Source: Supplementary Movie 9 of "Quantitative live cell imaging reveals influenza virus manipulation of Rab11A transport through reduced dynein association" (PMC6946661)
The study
The authors use dual-view light-sheet microscopy (diSPIM) to track, in 3D, Rab11A, a marker of recycling endosomes, and influenza viral RNA complexes in living A549 human lung epithelial cells, with cytoskeletal drugs or during infection with respiratory viruses.

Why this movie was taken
It is the sample dataset for infection with respiratory syncytial virus (RSV), to be compared with uninfected and influenza-infected cells. The A549 cell stably expresses GFP-Rab11A (white/grey) and was infected with RFP-expressing RSV at 0.1 pfu/cell, then imaged 16 h post infection at 37 °C; no separate RFP channel is labelled. One cropped cell is shown; the white rectangle is the coverslip plane. Later frames add the nucleus (blue surface) and computed tracks longer than 2 µm as coloured lines. In Supplementary Movie 1 track colour means time (blue early, red late) and red spheres are detected spots; probably the same here, but not stated. Volumes are about 0.7 s apart; the printed clock runs from 0 to about 418 s. Scale bar 5 µm.

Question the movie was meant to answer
How do GFP-Rab11A spots move in an RSV-infected cell, and where in the cell do they travel?

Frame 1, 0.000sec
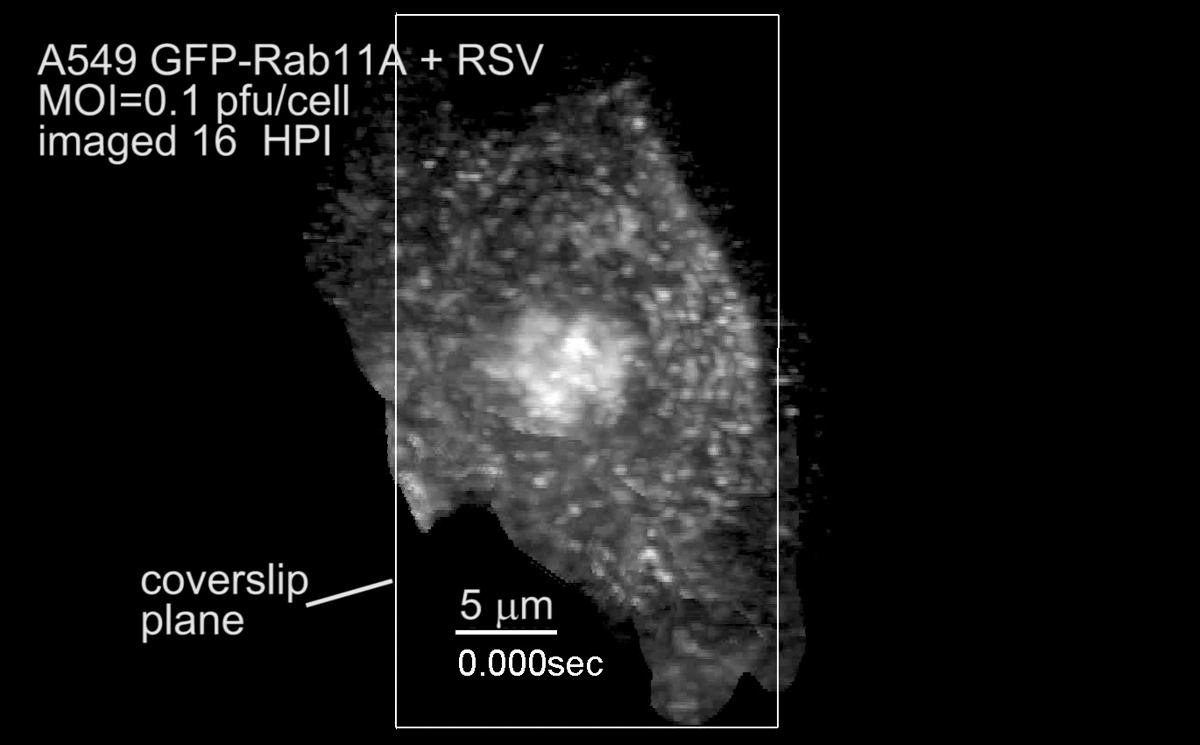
This A549 lung epithelial cell sorts much of its internalised membrane through recycling endosomes, which GFP-Rab11A marks. Rab11A is a small GTPase that, in its GTP-bound form, sits on these membranes and recruits effectors such as the FIPs, which link them to motors. In other cells, dynein gathers the carriers near the microtubule-organising centre, kinesins move them outward, and myosin V handles them in cortical actin before they reach the plasma membrane. Influenza loads its RNA complexes onto this route, and RSV has also been reported to depend on Rab11 and FIP2 for assembly or release. The movie asks whether Rab11A carriers still travel normally, and where, 16 h into RSV infection.

At the start, the cell keeps a polarised recycling system: Rab11A is concentrated in one lumpy cluster about 7 µm across, probably the pericentriolar recycling compartment, while many separate puncta, probably single or grouped carriers, fill the cytoplasm out to the margins and are dense along one long edge. The haze between them could be cytosolic Rab11A or unresolved vesicles. RSV has therefore not collapsed the whole pool into the centre or dispersed it, if this cell is infected; at 0.1 pfu/cell, with no RFP channel identified, the frame cannot confirm that. Motion cannot yet be judged.

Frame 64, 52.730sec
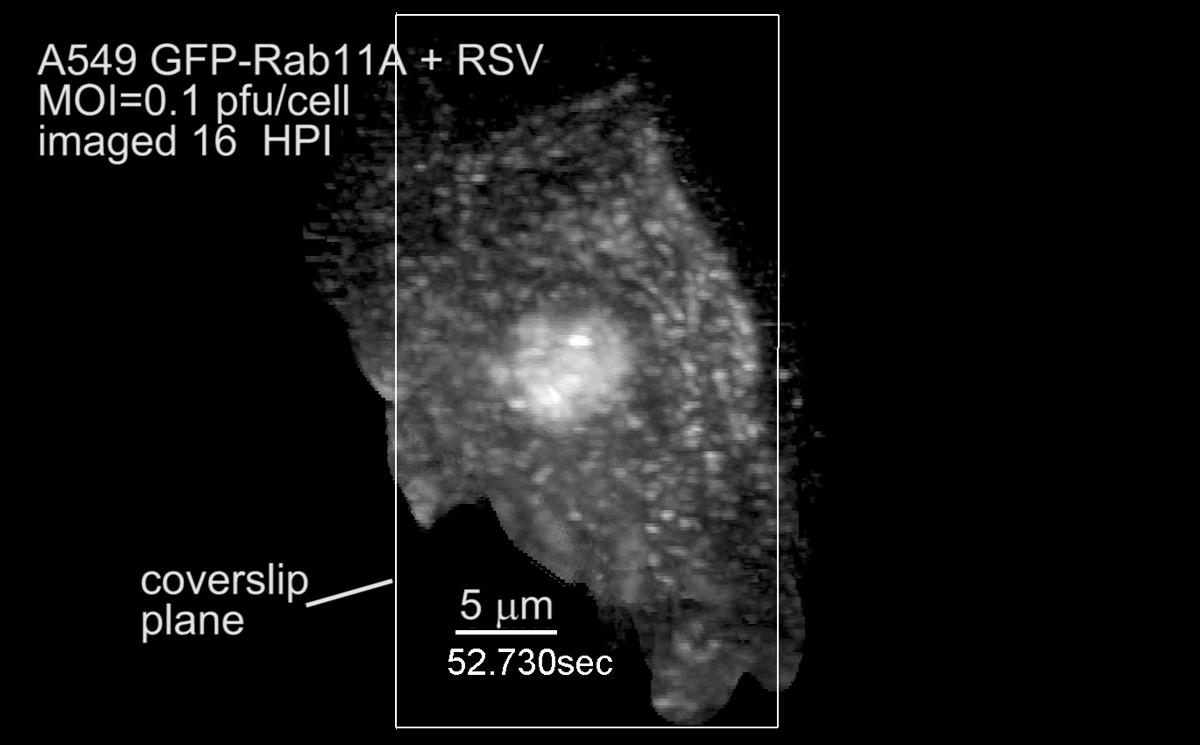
The recycling system holds its layout while its membranes keep rearranging. The central Rab11A cluster, taken as the pericentriolar compartment, stays in place, yet its bright lumps are redistributed within seconds, and its irregular outline is somewhat rounder by 53 s. A store that persists while its contents reshuffle would fit vesicles and tubules shifting, fusing or exchanging with the cytoplasm, although no carrier can be seen entering or leaving. Rotation of the cluster or changing focus could explain some of the reshaping.

Between the cluster and the long cell edge, Rab11A also appears in curved streaks a few micrometres long, roughly parallel to that edge, from about 27 s on. These are probably tubular recycling endosomes or carriers lined up on microtubules; a fast carrier smeared during one volume is another possibility.

One local change stands out. Bright puncta at the lower margin, near the root of the lowest protrusion, fade within about 45 s, while a diffuse patch of Rab11A begins to brighten there. Carriers may be leaving, or merging into a store of small vesicles, though a change in cell thickness could also do this. Elsewhere the puncta change pattern without emptying any region, but directions and speeds need the tracks. Nothing here yet separates an RSV effect from normal recycling.

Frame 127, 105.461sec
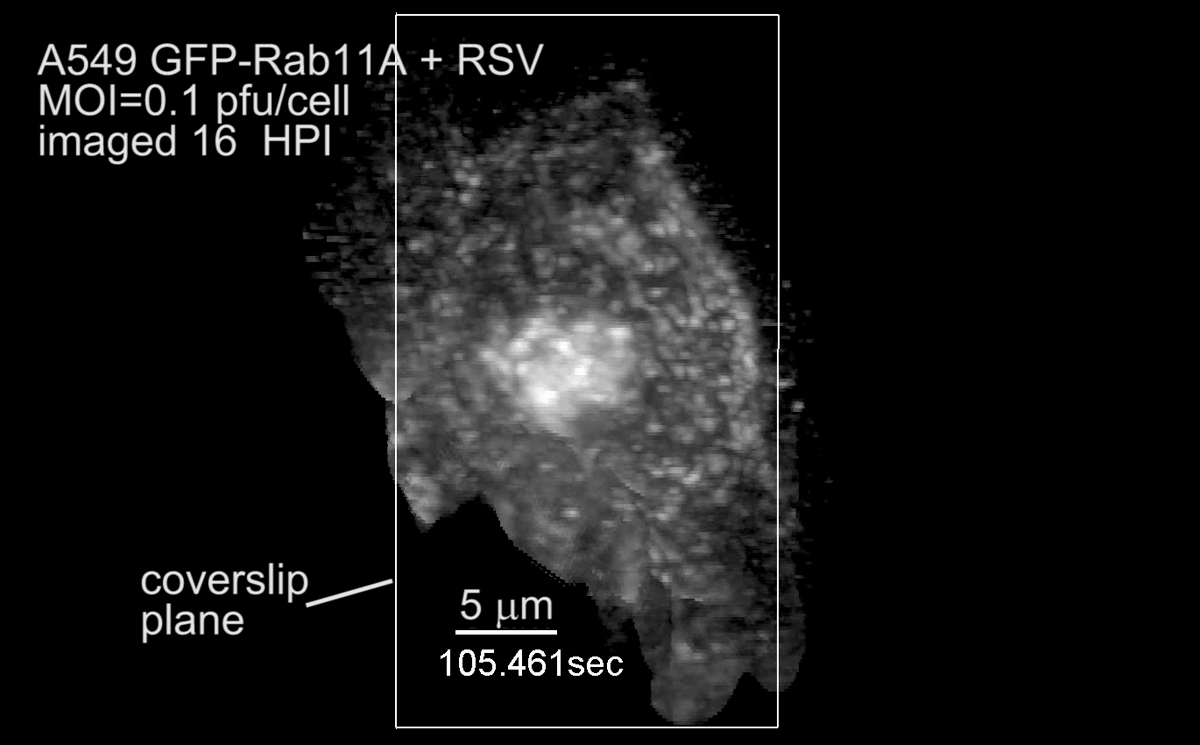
The Rab11A store keeps its size and place while its internal pattern changes: it stays about 7 µm long, its area varies by only about 5%, and its centre moves less than 0.3 µm, so the rounding noted at 53 s was a passing shape, not a trend. By about 70 s its outline is angular and extends on the side away from the long edge, and by 97-105 s separate lumps, each up to about 1 µm, stand out around its rim. Probably these are groups of vesicles or tubules, pulled apart and regathered by opposing dynein and kinesin, with budding and fusion also possible. A turning cluster could look similar, and no lump can be followed out into the cytoplasm.

The peripheral pool stays full: puncta between the cluster and the long edge change pattern repeatedly, and some still lie in curved rows, which favours carriers on shared tracks over one smeared carrier. Fewer puncta show below the cluster from about 79 s, but sharp rendering seams appear there too, so this need not mean carriers have left. At the lower margin the diffuse Rab11A patch stays brighter than its surroundings, so a local store may be building up there. An RSV effect still cannot be separated from ordinary recycling.

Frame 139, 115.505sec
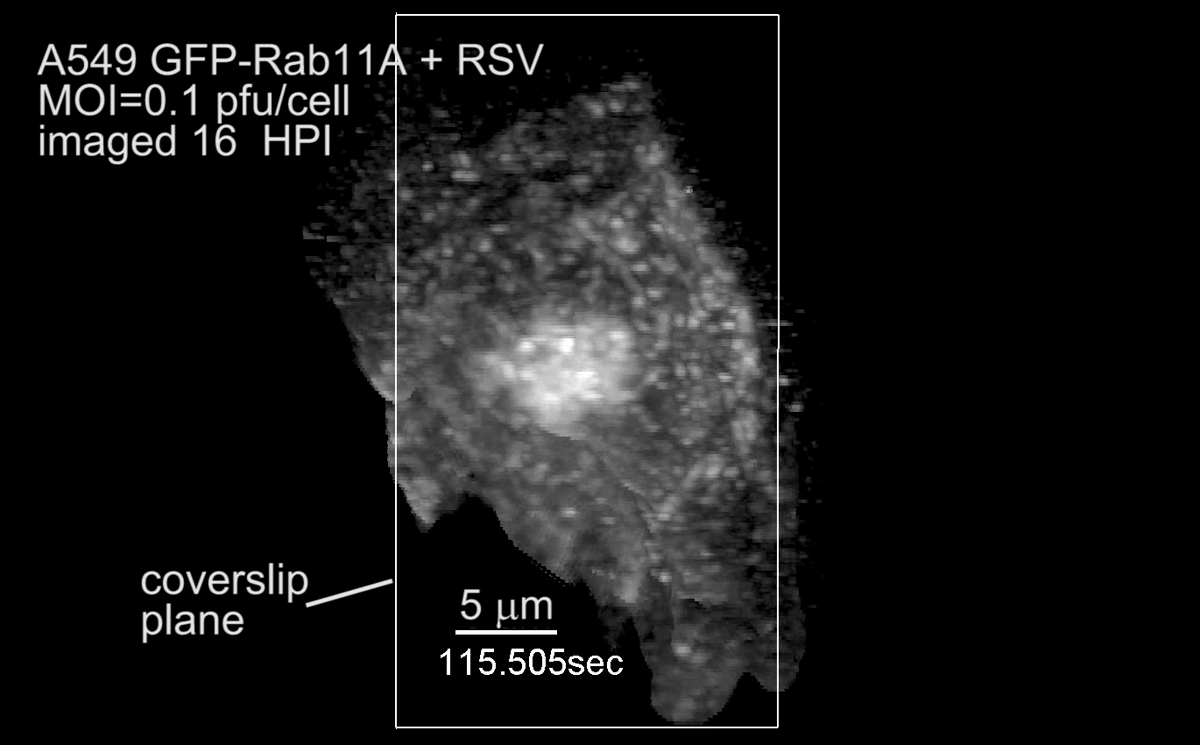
The central Rab11A store stays anchored, but its contents turn over unevenly. The brightest lump, on the side away from the long edge, fades after about 110 s, while two compact spots on the opposite rim hold their positions and stand out more clearly to 115 s. Some membranes therefore seem to be held, perhaps docked or tethered near the microtubule-organising centre, while others disperse or move deeper. The rest of the rim blends into haze, so most of the separate lumps at 105 s were another passing state.

Between the cluster and the long edge, thin streaks a few micrometres long become clearer from about 112 s, and puncta lie in a slanting row farther down the cell. This supports carriers or tubules aligned on cytoskeletal tracks, probably microtubules, though neither track nor motor is labelled. Puncta beside the cluster, on the side away from the long edge, blur, but a shift in rendered depth could explain this, so a loss of carriers cannot be inferred.

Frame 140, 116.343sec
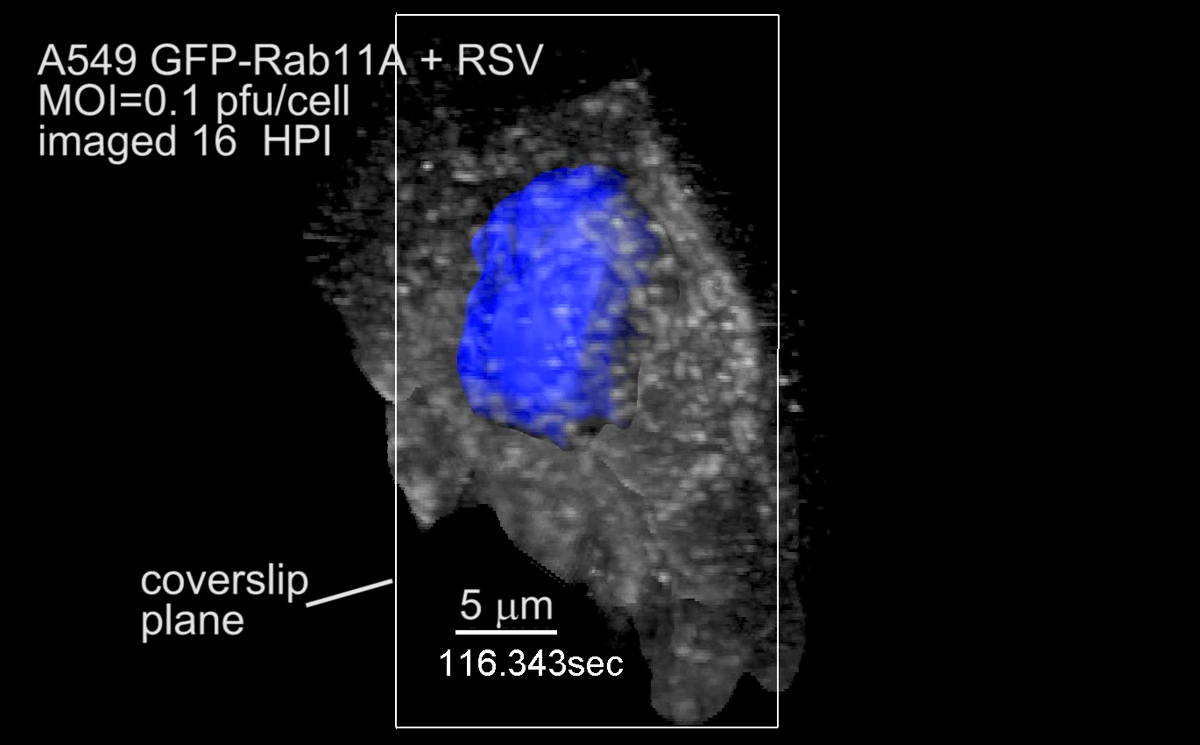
The nucleus now gives the recycling system an anatomical reference: it is about 14 µm long and 10 µm wide, and the Rab11A store overlaps its lower half in this view. The store's sudden absence is not dispersal. Less than a second has passed, and the added opaque nuclear surface would hide membrane lying behind it. The compartment therefore probably lies on the far side of the nucleus, closely apposed to it, as expected for a pericentriolar compartment near a nucleus-associated centrosome. Rab11A is not expected inside the nucleus, though a slightly oversized surface could also cover adjacent membrane.

Puncta remain visible over the nucleus, densest along the side facing the long cell edge, so carriers also occupy the thin cytoplasm on the near side. Some puncta described earlier as between the store and that edge therefore actually overlie the nucleus. The peripheral pool is still full. With no tracks yet, carrier routes around the nucleus and any RSV effect remain unresolved.

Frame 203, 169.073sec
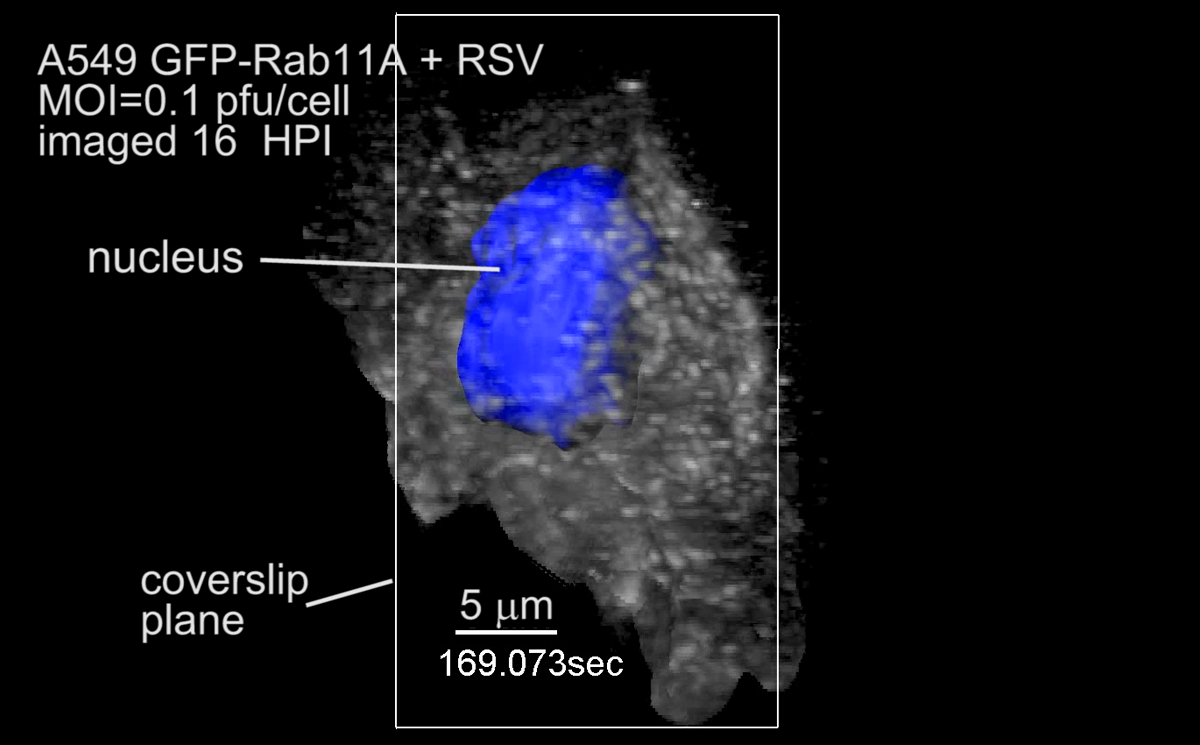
The peripheral recycling system stays in a mobile steady state: over 53 s the Rab11A puncta keep changing pattern, yet no cytoplasmic region lastingly fills or empties, apart from the patch at the lower margin, which becomes more compact and distinct by about 140 s. The cytoplasm between the nucleus and the long edge remains the most crowded. There, separate puncta alternate with short rows, including a curved row beside the nucleus at about 161 s that has broken up by 169 s. Carriers probably pause, then run briefly along microtubules bending around the nucleus, though movement in depth could also reshape such rows.

Puncta persist over the nuclear side facing the long edge, while few cross its opposite half. The carriers on the near side are therefore unevenly distributed, perhaps because cytoplasm is thinner there. On the margin away from the long edge, dim puncta flicker within an unchanged cell outline, so the cell is not visibly spreading or retracting.

A compact spot marks the upper cell tip for most of the interval, brightest at about 126-131 s and again at 165-170 s. Rab11A membrane is probably held, or repeatedly gathered, at this cell end, although no arrival was seen. The central store remains hidden, and no RSV effect can be distinguished.

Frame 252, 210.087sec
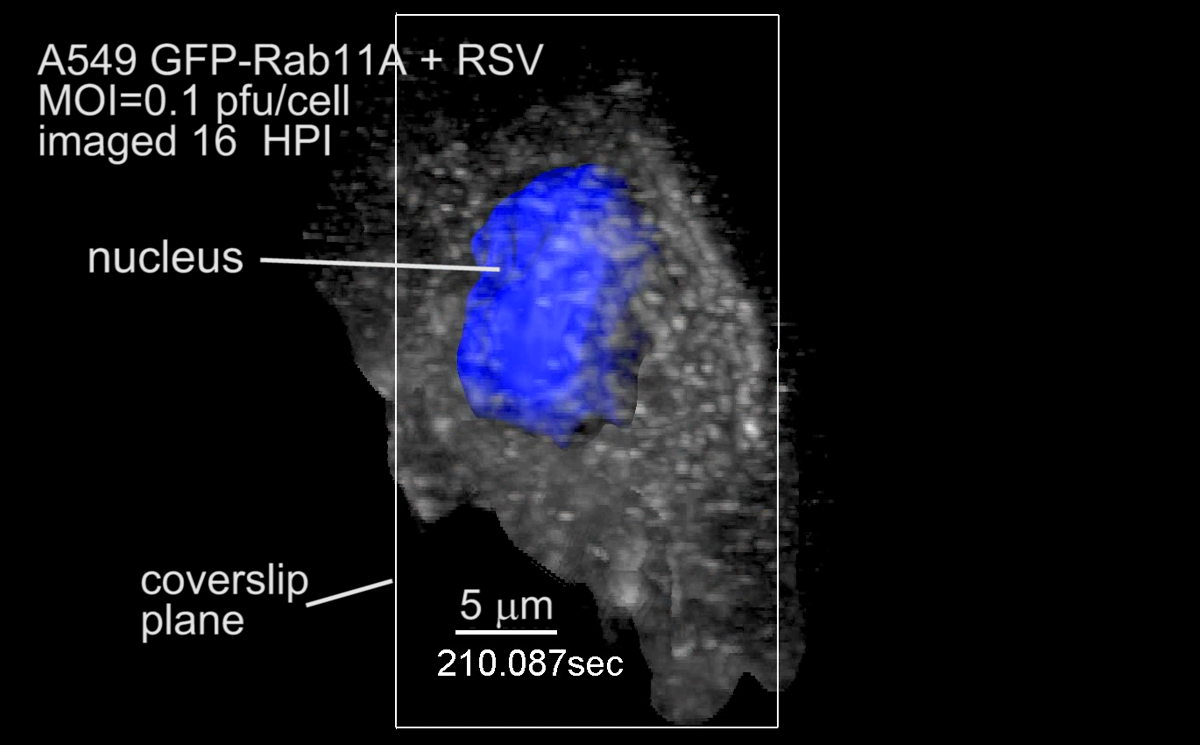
Along the long cell edge the recycling membranes become more aligned, while elsewhere some carriers stay still. Rab11A puncta beside the lower half of the nucleus join into a streak about 3 µm long at 203 s, parallel to the edge, and by 210 s a bright spot stands out near its lower end. Higher up, puncta also lie in a line following the edge. Carriers probably queue and move on microtubules running along this side, or a recycling tubule briefly stretches there; cortical actin with myosin V is another possible track. The direction of travel cannot be read from separate spots.

By contrast, one punctum near the lower end of the nucleus keeps its place through almost the whole 41 s, and the larger patch near the lower margin also persists. These membranes are probably tethered or docked, so the pool mixes mobile and stationary carriers. The spot at the upper tip dims by 176 s but brightens again near 196 s, so that site is probably emptied and reoccupied rather than holding one fixed membrane. An RSV effect remains unresolved.

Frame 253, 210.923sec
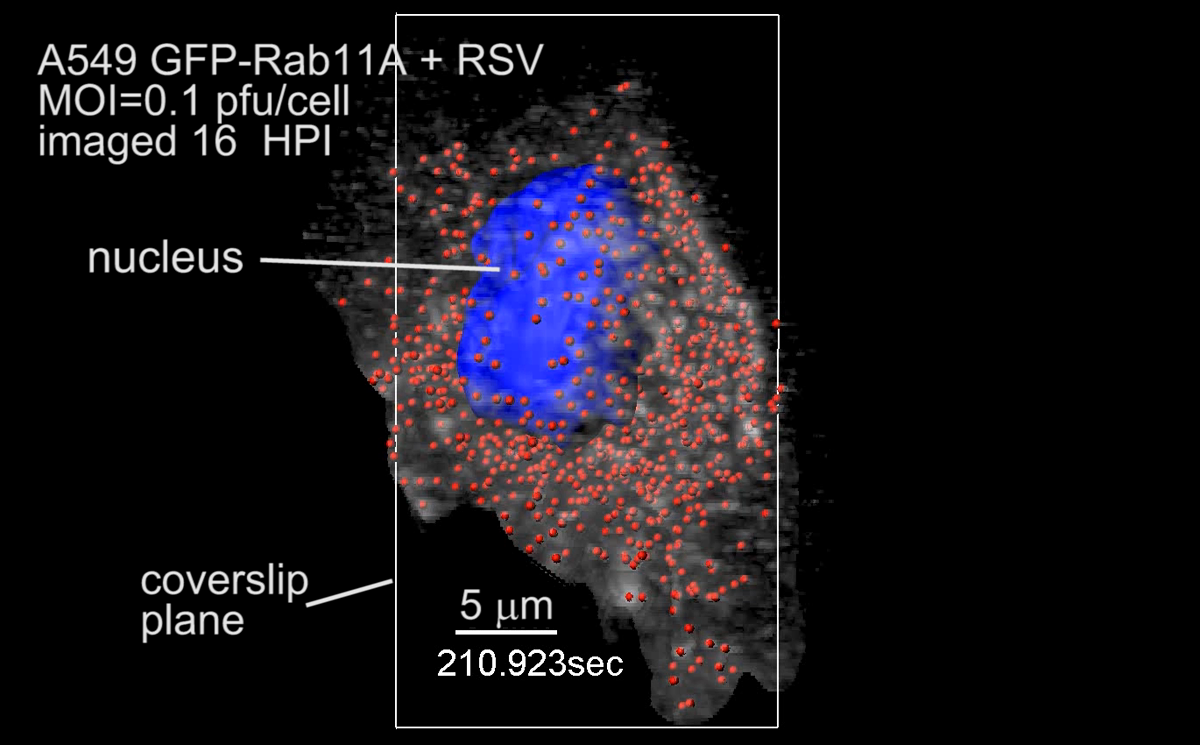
The Rab11A pool now appears as about 450 separate carriers spread through the cytoplasm. They did not form in 0.8 s: the spheres, probably detected spots, mark membranes that were already there. They are densest in a broad belt around the end of the nucleus where the hidden store lies and up the side facing the long edge, and sparser toward the upper end and the lowest protrusion. Carriers probably shuttle between the store and the periphery, though thicker cytoplasm would also put more spots in view.

The spheres also settle which way the cell is seen: wherever one meets the outline of the coverslip plane it hides the line, so the view is from the free surface, with the coverslip behind. Spots crossing the nucleus therefore lie in the thin cytoplasm above it, and the store is probably squeezed between nucleus and coverslip. In uninfected cells of the same study Rab11A is mostly apical; this low store could reflect infection, a drug-free variation between cells, or this cell's shape, and one cell cannot say which.

The cytoplasm at the store end of the nucleus, which looked hazy, holds many spots, so part of that haze is probably crowded small vesicles, and the apparent shortage from 79 s is unlikely to reflect real depletion. Spots hidden behind the nucleus go uncounted, and position alone shows no travel.

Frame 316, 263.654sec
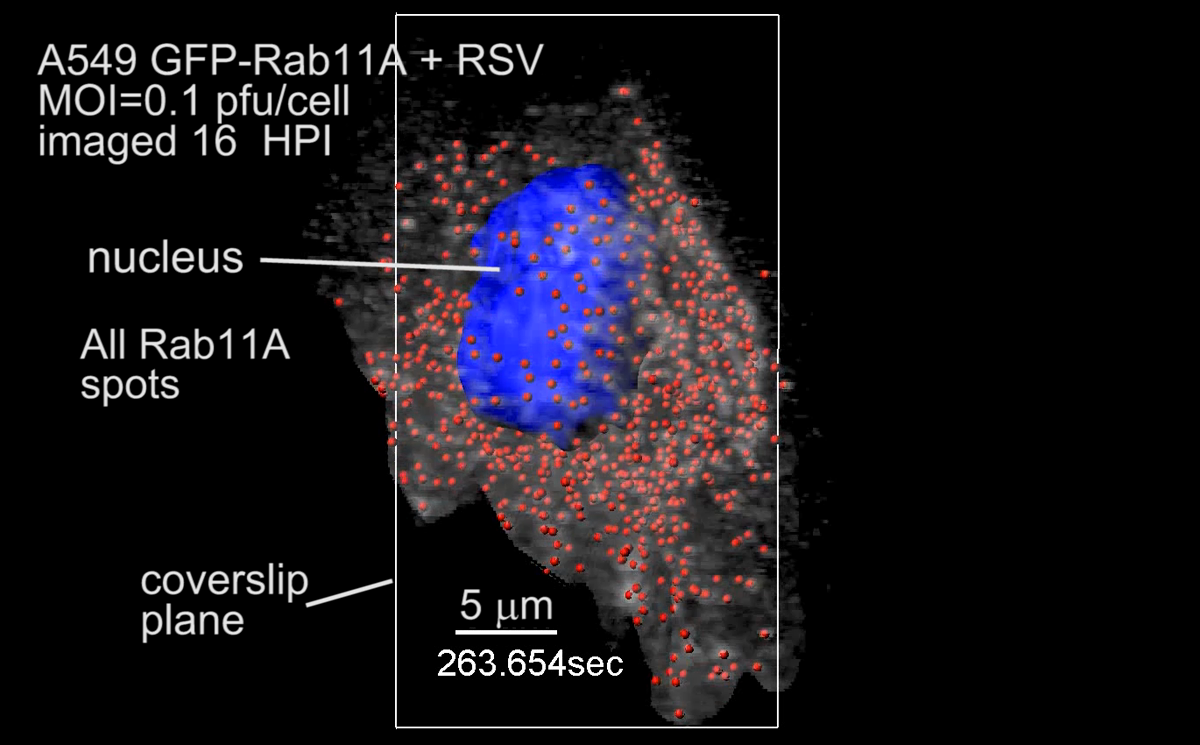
The recycling system keeps about 450 Rab11A carriers in circulation while their overall distribution barely shifts. The frame's label now confirms that the spheres are all the detected Rab11A spots. Over 53 s the spot pattern changes everywhere, yet the belt at the store end of the nucleus and along the long edge stays densest, with numbers there varying by about a tenth, and a smaller group persists in the lowest protrusion. Probably inward and outward transport, tethering and fusion roughly balance, although spots crossing the detection threshold could also cause some of the turnover.

Carriers overlie the nucleus throughout, in changing patterns, so the thin cytoplasm on its free-surface side is in continuous use rather than a brief passage. At the lower margin, spots recur at the persistent patch noted earlier, supporting a docking or gathering site. A spot also recurs at the upper tip, where Rab11A had come and gone before, so carriers are probably retained there or repeatedly reach it.

Spots carry no identity between frames, so routes, and any RSV effect, remain unresolved.

